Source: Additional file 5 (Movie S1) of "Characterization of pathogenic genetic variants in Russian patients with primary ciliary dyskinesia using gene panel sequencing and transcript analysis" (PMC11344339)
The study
The authors examine 21 Russian families diagnosed with primary ciliary dyskinesia (PCD), an inherited disorder of motile cilia, combining clinical data, gene-panel sequencing, transcript analysis and high-speed video microscopy of brushed airway cells.

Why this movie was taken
It is the recording for proband PCD-#01 II1, a 7-year-old boy carrying two different truncating variants in DNAH5 (c.8440_8447del and c.10815del), a gene for an outer dynein arm heavy chain. The text refers to bronchial cells. Living cells from a brush biopsy, suspended in saline under a coverslip, are seen by phase contrast (40X objective); there is no fluorescent marker. Single panel, no labels, printed clock or scale bar. The camera was set at 124 frames per second and files were analysed in slow motion; the real interval between the movie's frames is not stated. Cells were filmed from the top or the side; which view this is is not stated.

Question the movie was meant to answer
Do the cilia of this patient's airway cells move, and if so, how and in what pattern?

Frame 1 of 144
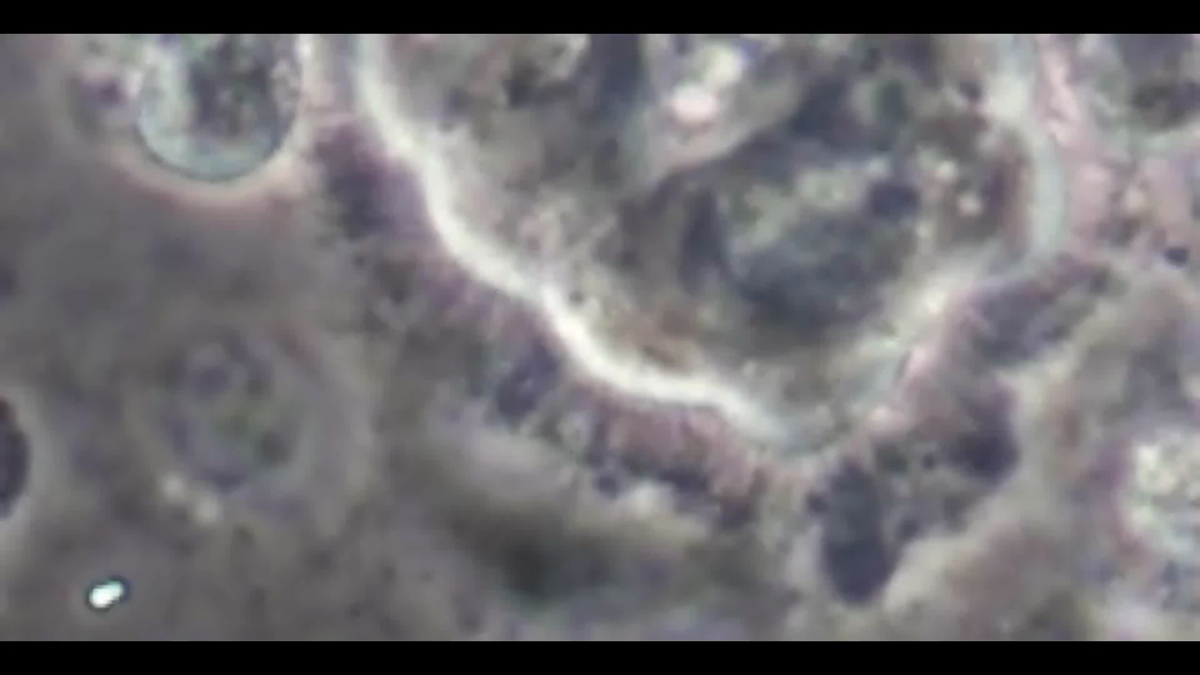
The brush has lifted a cluster of airway epithelial cells into saline, and its scalloped border carries a fringe of fine, roughly parallel projections, which I read as cilia on the apical surface seen in profile, so probably a side view. The bright line beneath them is the cell edge, enhanced by the phase halo. Inside lies granular cytoplasm. Rounded cells, probably detached epithelial or inflammatory cells, lie nearby, and dark clumps in the fringe may be bunched cilia or trapped mucus and debris.

In healthy airway, each multiciliated cell bears some 200 cilia. Dynein arms use ATP to slide neighbouring microtubule doublets, and the anchored axoneme turns that sliding into bending. Outer arms supply much of the power and set beat frequency, typically around 10 beats per second or more; inner arms shape the bend. Coordinated strokes then carry mucus toward the throat.

This boy's two truncating DNAH5 variants, if on opposite alleles, should leave little or no working outer-arm heavy chain. In other DNAH5 patients, cilia are still built but are mostly immotile or only flicker. The fringe here fits preserved ciliary assembly. One frame cannot show whether these cilia beat; the test is whether the fringe bends in later frames while the cell border stays put.

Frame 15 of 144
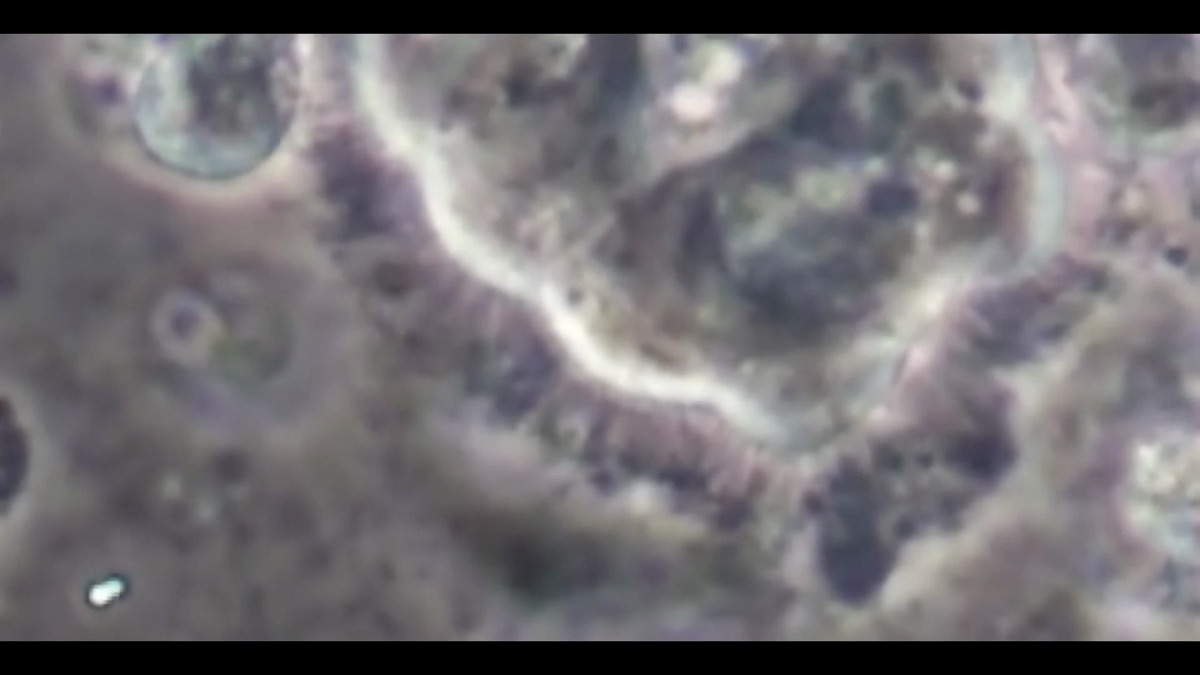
The cilia make no sweeping stroke: close to the cell border the projections keep their angle and spacing, and the large dark clump at the tip of the cluster stays in place. If every camera frame was kept, this stretch lasts only about 0.11 s, roughly one beat at 10 per second, yet a healthy fringe should have swept visibly within it. The absence of a stroke fits the loss of outer-arm force expected from the DNAH5 variants. The outer edge of the fringe on the flank facing the loose cell is less still: faint dark material there shifts and a dark tuft loosens slightly. The loose cell's blurred outline overlaps part of this flank, so weak ciliary movement is only a possibility, and a longer record is needed.

The largest movement is that of a loose rounded cell beside the cluster. It travels steadily toward its rounded neighbour, by about half that neighbour's diameter, and a ring-like inclusion, perhaps a vacuole or granule, becomes distinct near its edge while other contents fade. The cell is probably drifting and rolling in the saline, with focus changes contributing. Since the nearby fringe is not stroking, currents under the coverslip are a likelier cause than ciliary pumping.

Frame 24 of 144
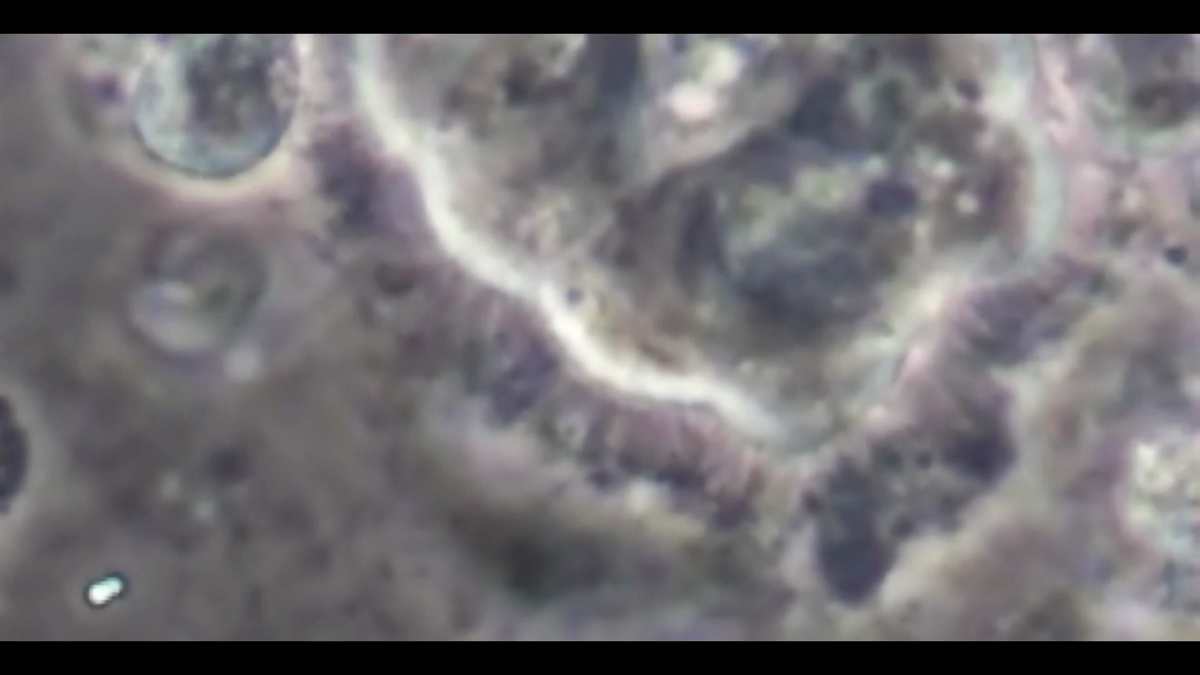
The cilia still do no visible work: near the cell border the projections keep their angle, and the large dark clump at the cluster's tip holds its place beside a steady edge. With the earlier stretch this is about 0.19 s if every camera frame was kept, close to two beats at 10 per second. That strengthens the reading of cilia without an effective stroke, as expected if outer-arm motors are missing. On the flank facing the loose cell, the outer part of the dark tuft continues to change faintly while its base stays put, so weak movement of the tips is not excluded.

The loose rounded cell keeps travelling toward its rounded neighbour, by about a quarter of that neighbour's diameter, and turns as it goes. Its ring-like inclusion smears into a pale crescent, so it is probably rolling and changing depth. As its trailing edge passes, a small bright granule is uncovered; the granule itself does not move with the cell, so it is probably a separate particle at another depth. Neighbouring cells and particles stay put and may be stuck to the glass while this cell floats free in a local flow. Cilia hidden on its own surface could also move it, but I see none.

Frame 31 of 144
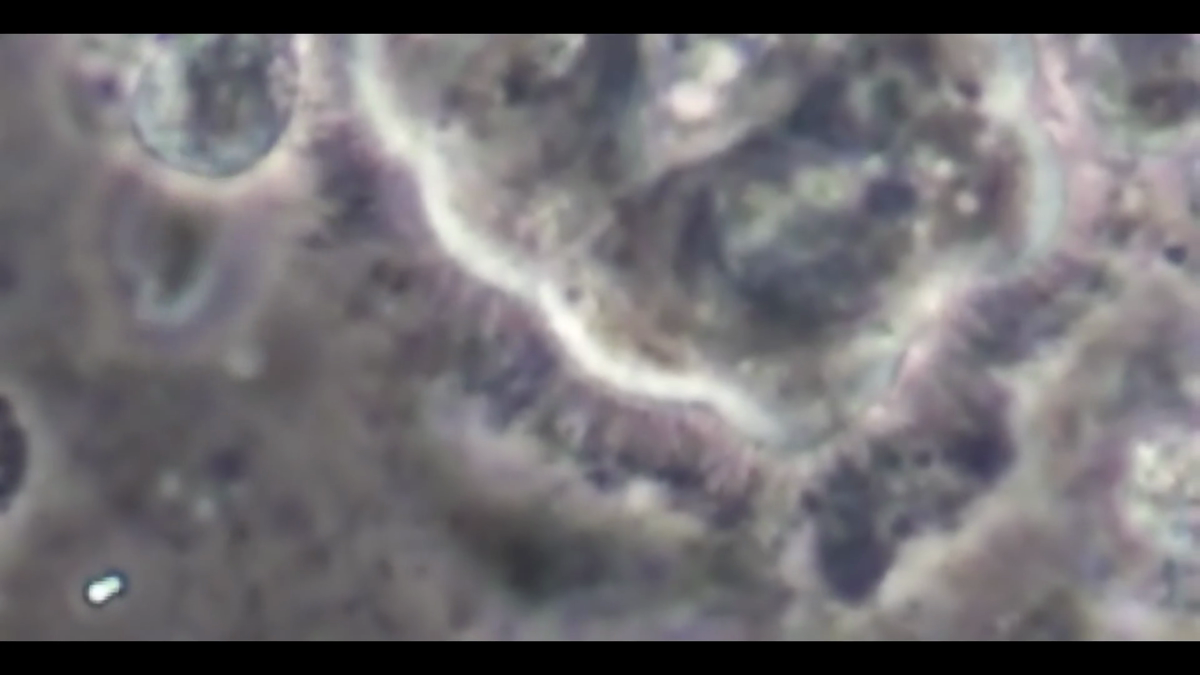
The cilia make no stroke, but one tuft does not stay still. On the flank facing the loose cell, the outer part of a dark ciliary tuft opens from a compact outline into a comb of separate points, and its dark tip shifts outward, while its base and the adjacent cell edge hold. If every camera frame was kept, this takes about 0.06 s and the whole record is now about 0.24 s, more than two beats at 10 per second. The large dark clump at the cluster's tip and the far flank remain at rest. A local change with a fixed base could be weak bending of some cilia, passive bending by fluid, or mucus slipping among them; one interval cannot decide.

The loose cell slides on toward its rounded neighbour, by about a quarter of that neighbour's diameter, and speeds up slightly at the end. Its round outline fades, its pale crescent narrows into a hook, and a dark elongated centre opens beside it, so it is probably tilting and moving out of the focal plane as it drifts. The bright granule stays behind, which supports its being a separate particle.

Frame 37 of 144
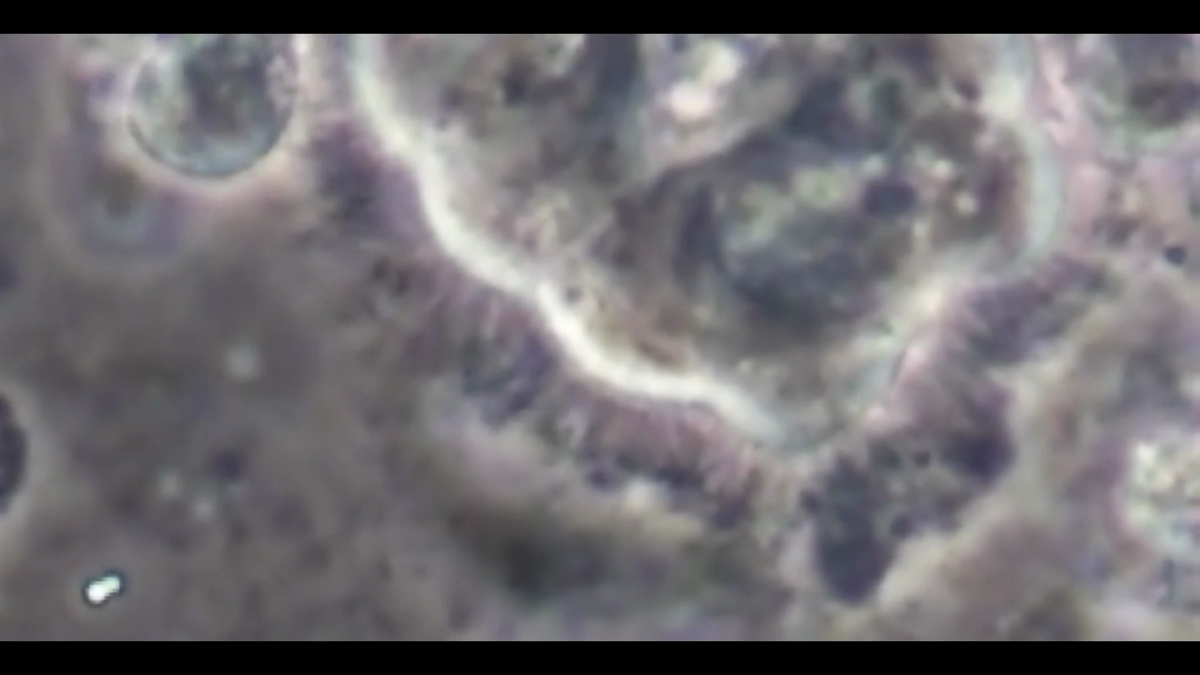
The cilia still do not stroke, yet the restless tuft on the flank facing the loose cell now shows movement in a definite direction. A faint dark strand at its outer edge sweeps along the fringe toward the large dark clump at the cluster's tip, while the ciliary bases and the clump itself stay fixed. Weak bending of a few cilia would look like this, but a single sweep could also be passive. If every camera frame was kept, the record is now about 0.29 s, nearly three beats at 10 per second, without a full stroke anywhere, which continues to fit cilia that were built but lack outer-arm force.

The loose cell speeds up. It slides to its rounded neighbour and then along that cell's side, away from the ciliated cluster, with its largest step at the end. Its crescent shrinks and its outline dims, so it is probably also leaving the focal plane. It covers roughly half the neighbour's diameter in about 0.05 s at camera rate, far too fast for crawling. A local current at another depth is likely; hidden cilia are less likely. The bright granule stays behind.

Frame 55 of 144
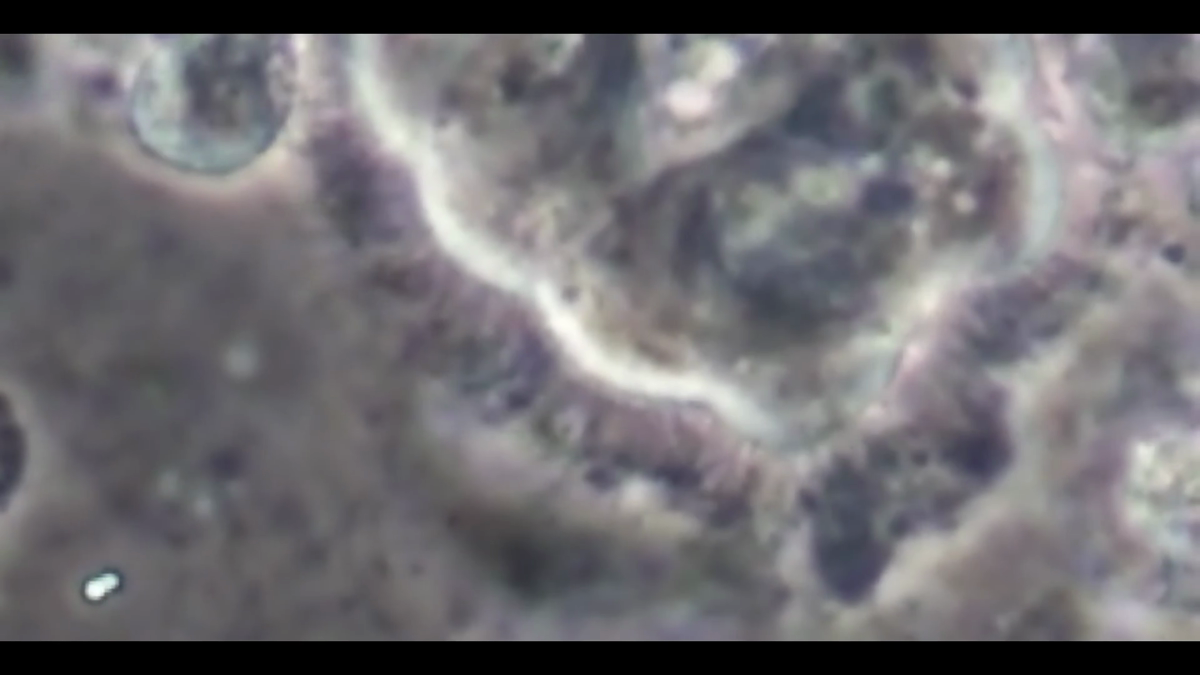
Part of the ciliary fringe moves weakly, though still without a stroke. In the tuft on the flank facing the rounded cell, the faint outer strand first returns toward the rounded cell and then, in the last third of the interval, sweeps back toward the clump at the cluster's tip. This reversal favours active bending of a few cilia over passive drift, since the loose cell's flow runs one way only. The ciliary bases, the large dark clump and the cell edge stay fixed, and the far flank is nearly still. If every camera frame was kept, the record now reaches about 0.44 s, more than four beats at 10 per second. Mostly unpowered axonemes with a little residual bending, perhaps from inner arms, fit well.

The loose cell finishes its departure. It slides continuously past the side of its rounded neighbour, away from the cluster, slowing toward the end, and is almost wholly out of view by then. A dark smudge it had covered reappears and stays put, as does the bright granule, so the cell probably passed at another depth. This strengthens the idea of passive drift in a current. No part of the fringe visibly drives it, so its travel is no evidence of ciliary pumping.

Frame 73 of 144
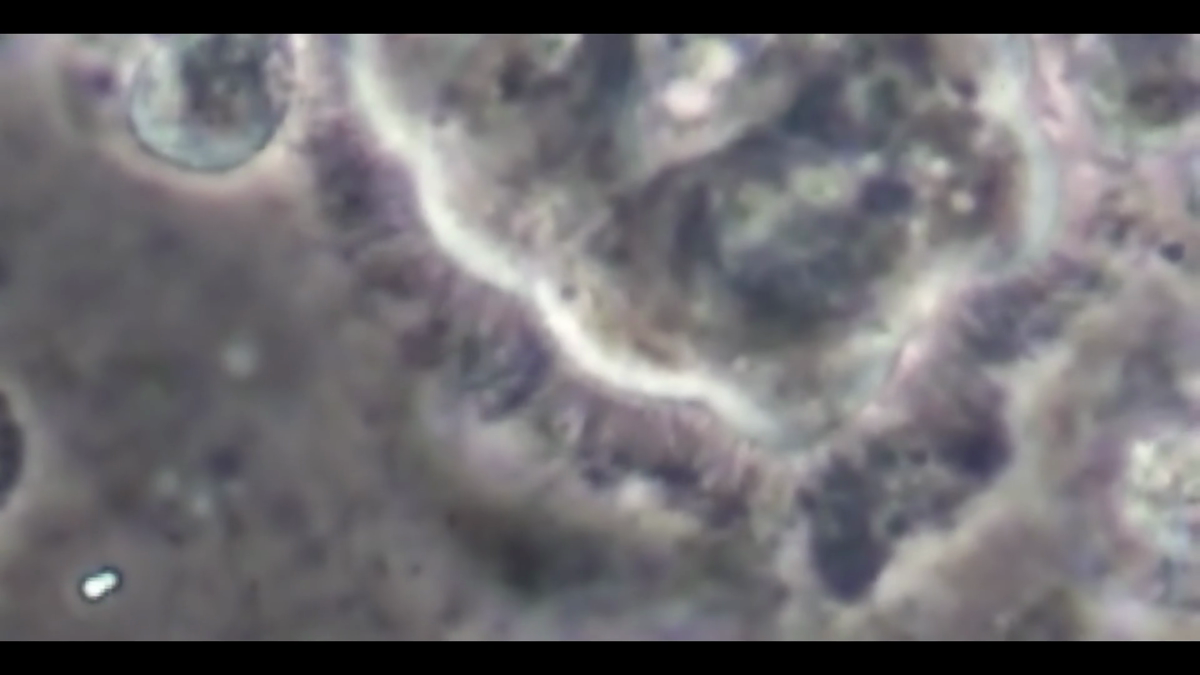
Weak movement in the ciliary fringe continues after the loose cell has left. In the tuft on the flank nearest the rounded cell, the outer strand ends its sweep toward the clump at the cluster's tip and then returns partway, while the bases of the cilia hold. A flow from the passing cell can no longer explain this, so residual bending of a few cilia is now the likelier reading, though loose mucus among the tips remains possible. Most of the fringe, including the large dark clump, stays at rest. If every camera frame was kept, the record is now about 0.58 s, nearly six beats at 10 per second, without an effective stroke. Remaining inner arms could supply such small movements, as in other DNAH5 patients whose cilia are partly immotile (PMC13598022).

The failure to stroke does not by itself identify the cause: cells damaged by brushing or short of ATP would also beat poorly. The patient's DNAH5 variants make missing outer-arm force the likelier explanation, but this film cannot confirm that the cells are healthy.

The drifting loose cell is gone, and its rounded neighbour and the bright granule barely shift, so no current strong enough to carry them is evident.

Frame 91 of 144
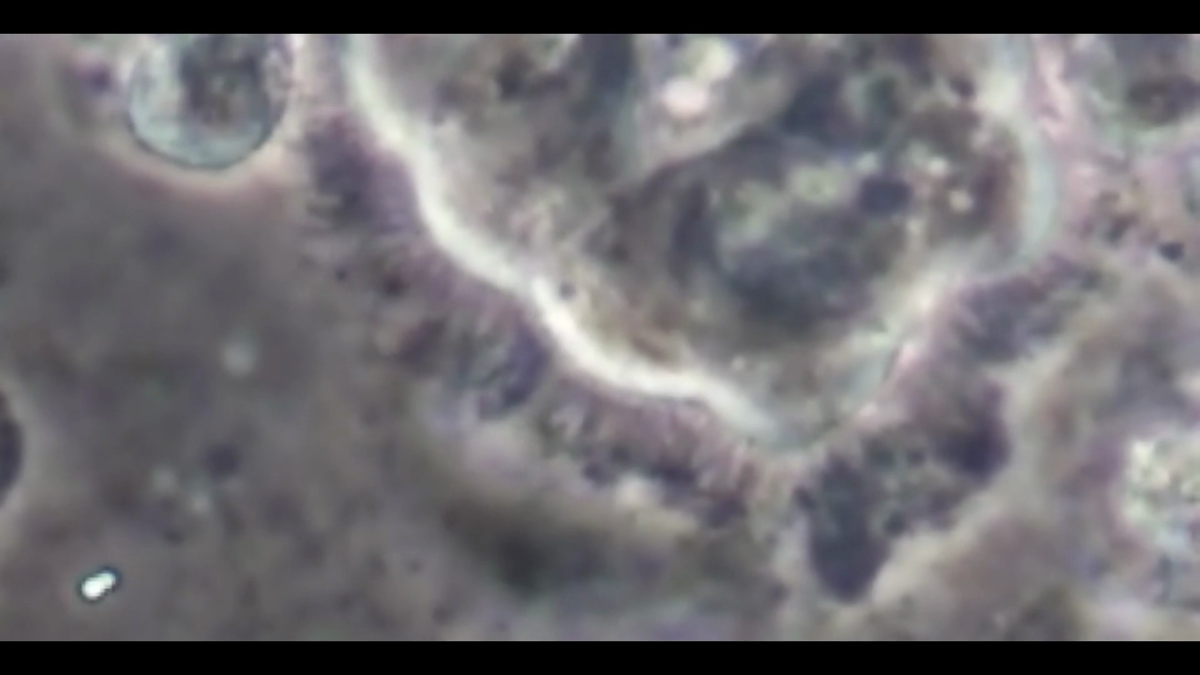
The cilia still produce no effective stroke, but the border does not behave uniformly. On the flank near the rounded cell, a thin dark streak swings out from the edge of the tuft, sweeps toward the clump at the cluster's tip early in the interval and has drawn back by the end. Its neighbours along the lower outer fringe also shift, while the ciliary bases, the large dark clump and the cell edge stay fixed. Small-amplitude, local and uncoordinated movement of this kind fits a few cilia flickering without outer-arm force. If every camera frame was kept, the record is now about 0.73 s, some seven beats at 10 per second.

Nearer the rounded cell, small dark spots and fine streaks become clearer among the outer fringe, and a dark smudge deepens. The adjacent edge keeps its sharpness, so a general change of focus is unlikely; these may be ciliary tips or mucus moving into the focal plane.

Residual movement of some cilia argues against complete death or ATP loss throughout the cluster, though partial damage is still possible. Material at the ciliary tips is not carried along the border, so the flicker shows no sign of the transport that would clear mucus.

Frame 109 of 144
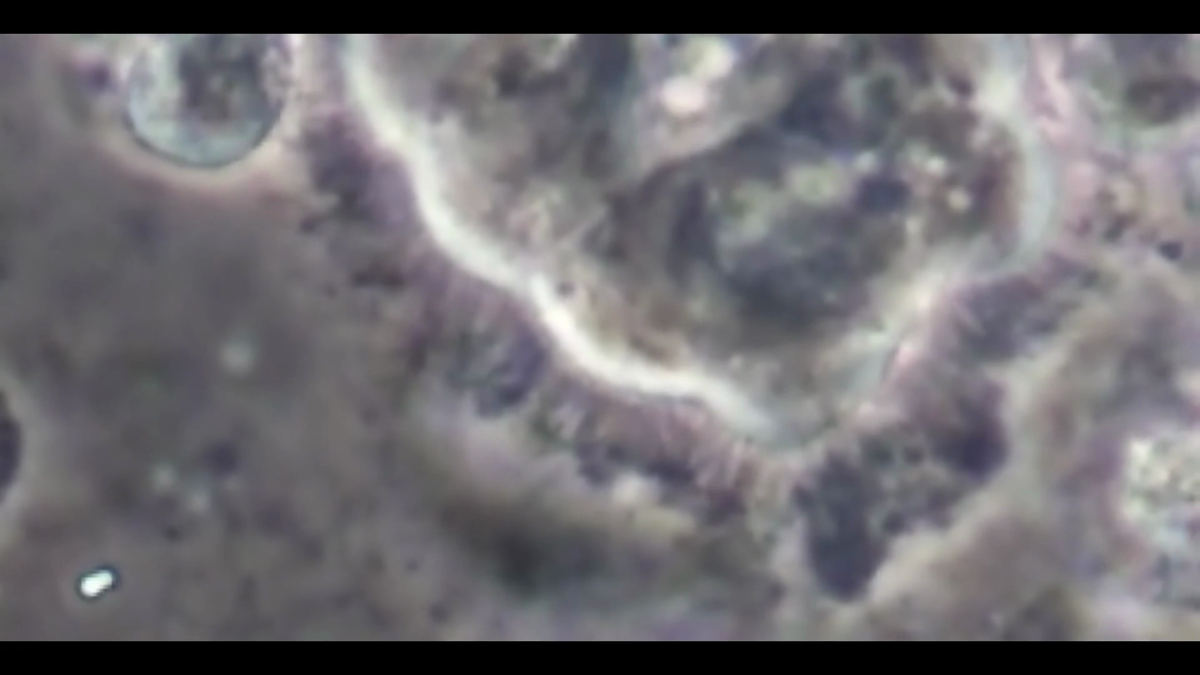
The weak flicker goes on without becoming a stroke. In the tuft on the flank near the rounded cell, the outer material moves back toward the rounded cell and then forward again late in the interval. These forward sweeps have been recurring roughly every 26 frames in this small patch, about 0.2 s or five per second if every camera frame was kept, which is slower than healthy airway cilia and confined to the tips. Near the cell border the projections keep their angle, and the large dark clump holds its place. The record is now about 0.87 s. Cilia with assembled axonemes but little force fit this; partial ATP loss or brushing damage could look similar.

Closer to the rounded cell, a compact dark spot at the outer edge of the fringe spreads into a short bar and the smudge beside it narrows, mostly in the first half, after which both hold. This change does not swing back within the interval. Loose mucus, debris or a bunch of tips may be settling or tilting. Nothing is carried along the border.

At the end, the dark smudge that had been still in the saline begins to drift toward the side of the rounded cell.

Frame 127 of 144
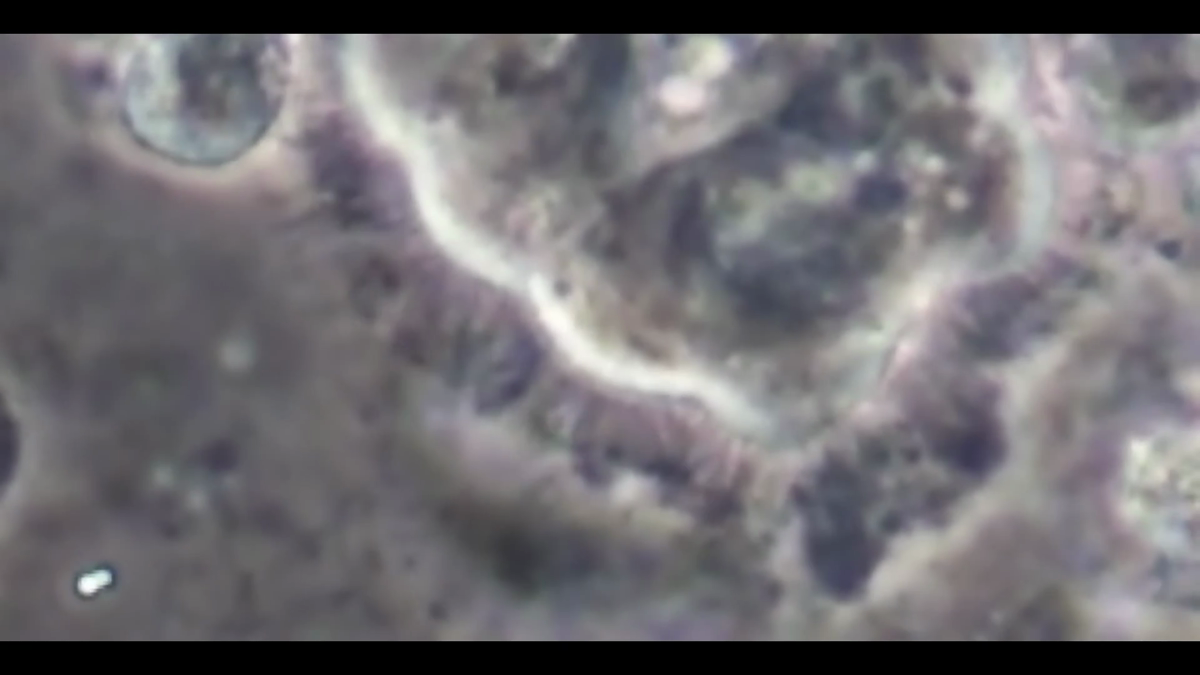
The cilia still make no effective stroke, and the small restless patch of tips keeps moving back and forth on the flank near the rounded cell. Near the cell border the projections keep their angle and the large dark clump stays put. If every camera frame was kept, the record is now about 1.0 s, roughly ten beats at 10 per second. That continues to favour assembled axonemes with only weak residual bending, with partial ATP loss or brushing damage not excluded.

Fluid nearby is probably moving. The dark smudge that had lain still in the saline drifts steadily toward the side of the rounded cell, covering nearly half that cell's diameter, on much the same heading as the departed loose cell. Its smooth one-way path resembles passive flow more than pulses from beating cilia, although the bright granule beside it does not move, so the smudge probably came free or lies at another depth.

At the outer fringe, the dark bar rounds up with a paler centre, and a compact spot nearer the rounded cell draws out into an outward-pointing streak. Neither swings back within the interval. Weak movement of ciliary tips, or mucus strands tugged by the flow, could explain them, though focus may contribute.

